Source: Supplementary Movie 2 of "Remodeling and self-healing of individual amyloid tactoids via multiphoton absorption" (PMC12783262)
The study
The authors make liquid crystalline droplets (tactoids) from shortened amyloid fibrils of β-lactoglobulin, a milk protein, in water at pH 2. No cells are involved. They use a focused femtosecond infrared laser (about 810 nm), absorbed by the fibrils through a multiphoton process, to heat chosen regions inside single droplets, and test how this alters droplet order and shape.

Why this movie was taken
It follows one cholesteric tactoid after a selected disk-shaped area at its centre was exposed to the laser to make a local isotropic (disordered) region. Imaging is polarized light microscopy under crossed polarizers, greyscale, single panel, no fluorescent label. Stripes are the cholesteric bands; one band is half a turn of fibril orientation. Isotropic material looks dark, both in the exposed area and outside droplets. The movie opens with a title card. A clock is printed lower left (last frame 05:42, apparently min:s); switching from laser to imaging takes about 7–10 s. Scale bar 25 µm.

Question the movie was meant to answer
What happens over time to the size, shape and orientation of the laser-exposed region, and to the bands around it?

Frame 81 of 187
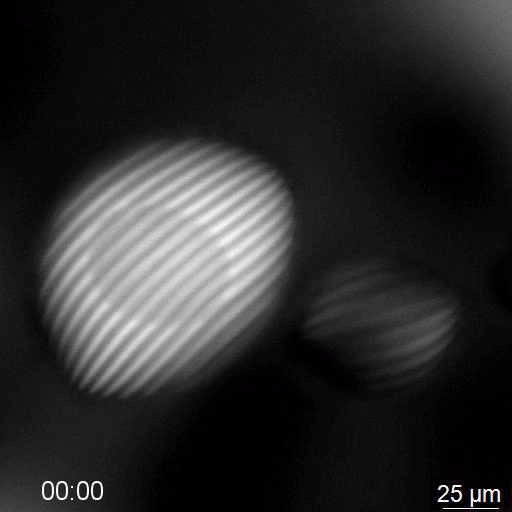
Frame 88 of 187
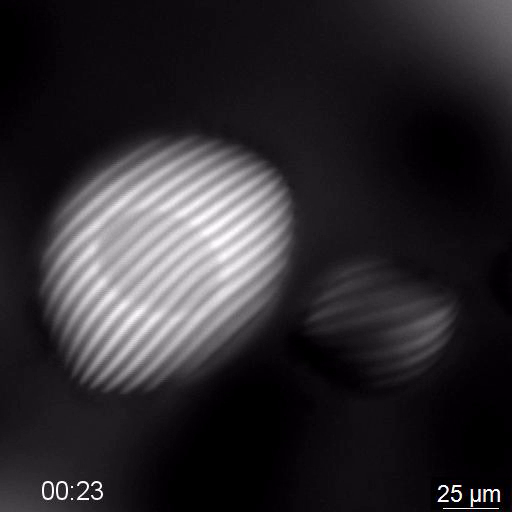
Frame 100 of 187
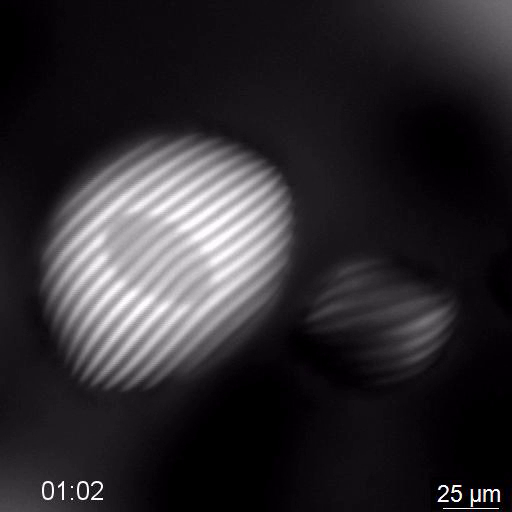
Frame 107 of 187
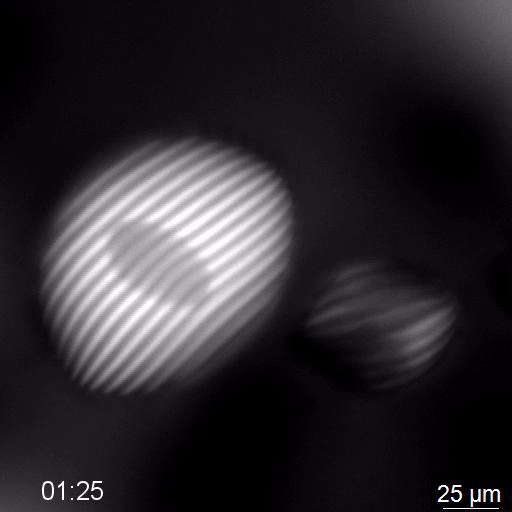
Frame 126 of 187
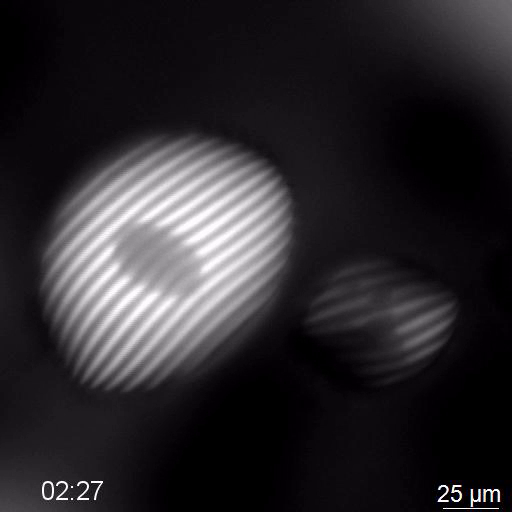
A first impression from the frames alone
The isotropic pocket swaps its long axis by about 90° through two shape changes, without rotating bodily. Seen: the patch first narrows fast along the bands (about 53 to 29 µm by 01:25) while staying near 50 µm along the twist axis. Narrowing then almost stops and the pocket shortens along the twist axis, is round near 04:16, and ends as a short spindle along the bands (about 30 by 25 µm). Width along the bands creeps back up by a few µm, so this is not simple shrinkage. Known: planar anchoring favours an isotropic inclusion elongated along the director. Inference: a fast stage of layer growth or flow along layers overshoots into an unfavourable oval, and slower cross-layer rearrangement then corrects it. A single tension-driven relaxation would not be expected to pass from an oval across the bands, through a circle, to an oval along them.

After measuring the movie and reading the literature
Melted pocket changes its long direction while settling
In the one movie of this experiment, a laser-melted disk inside a striped protein droplet first shrinks along the stripes and later across them, so its long direction switches from across the stripes to along them; the source paper already plots this switch.

What could not be tested comes first. There is one movie of this experiment, one droplet and one pocket. The three other movies I opened have different geometries, so repetition is not testable, and nothing in the data separates layer growth from flow.

The movie follows a disk of disordered material melted by a laser inside a striped, cholesteric droplet of amyloid fibrils. The first reader saw the pocket change from long across the stripes to long along them. In this 1 of 1 pocket that is correct. After removing drift, I find that it narrows along the bands from about 55 to 25 µm in 85 s while its length across them falls only from about 68 to 55 µm. Later the across-band length shrinks, the two are equal near 256 s, and the pocket ends at 29.7 by 24.2 µm. Three thresholds of the brightness rim agree. The coarser contrast rim does not show the final elongation. The axis sweeps about 70 degrees, so the absence of any rotation is not proved.

The pocket lengthens again along the bands by 4-5 µm, a change of the order of the softening rim. Width along the bands is not a single exponential, but the two-rate fit does not determine two rates, and the other axis needs only one. Whole bands return at both ends. This fits easy movement along layers and slow movement across them. 'Overshoot' is inference.

The main result is already in the source paper, which plots both axes and their ratio for this droplet, crossing below one, and describes fast recovery along the bands, steps across them and a final negative tactoid along them. A cross pattern in the supplement crosses in the same way. The nearest other paper that I opened describes single-exponential shape relaxation of ordinary, not negative, tactoids. What is left is the small re-lengthening and a clock mismatch: 342 s in the movie, about 180 s in the figure.

One side reading survives in a weaker form. After about 70 s the pocket's area falls by 45%, yet it darkens so that area times missing signal changes by only -11% to +51%, while its rim softens and outside contrast holds steady. A thin layer rounding up in depth would do this. Before 70 s the contrast measure nearly halves, which speaks for real loss or a poor rim. The brightness measure depends on an unknown reference, and no side view exists. I give it 0.4.

Overall: real, measurable, and already reported.

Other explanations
1. Uneven dose or badly defined rim makes the early oval, about 7%. For: weak contrast, no brightness rim before about 47 s, 68 x 55 µm in the first frame. Against: the ratio is about 2.1 at 70-93 s, when the rim is clear.
2. Focus or lamp change makes the late inversion, about 5%. For: corner patch dims 79 to 62 and the neighbour droplet 22 to 13.5 after 249 s; the rim softens. Against: relative band contrast outside the pocket stays 0.14-0.18 throughout, and the ratio falls from 2.1 to about 1.1 before the strong dimming.
3. Bodily rotation of a fixed oval, about 3%. For: axis sweeps 11 to 81 deg. Against: ratio changes from 2.3 to 1.14 and the two widths change at different times.
4. Tension-driven shrinkage at one rate, about 2%; the non-monotonic width speaks against it.
The depth reading in novel_case is compatible with the best explanation, not exclusive.

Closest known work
PMC12783262 (source, opened): same droplet, axes, inversion and along/across account. Left over: a 4-5 µm re-lengthening where the paper says constant, and a somewhat more elongated end (0.81-0.86 against about 0.9-0.95).
PMC9120485 (opened in passages): shape of stretched amyloid and cellulose tactoids relaxes by one exponential; cholesteric structure by two. Same materials, but positive droplets in isotropic fluid, not an isotropic pocket in a cholesteric.
PMC7591495 and PMC4995677 (search abstracts only, not opened): flow-deformed amyloid tactoids; condensing and melting nematic droplets.

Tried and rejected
My earlier statement that the area falls five-fold while the missing signal does not mixed two rim methods and a guessed first area (2592 µm²), and a check's 31 s area (3598) came from a failed rim. Redone with one rim: area falls 4.1-fold, the contrast deficit halves (1151 to 586), and the brightness deficit depends on the reference. I withdrew the whole-movie claim. Phase-correlation registration failed and was replaced. Checks ended in errors and were redone. Movie 3 opens on a large dark region with an inner nucleus; Movies 7 and 8 show whole cuts healing; none was counted as a repeat. Literature searches gave no closer match.

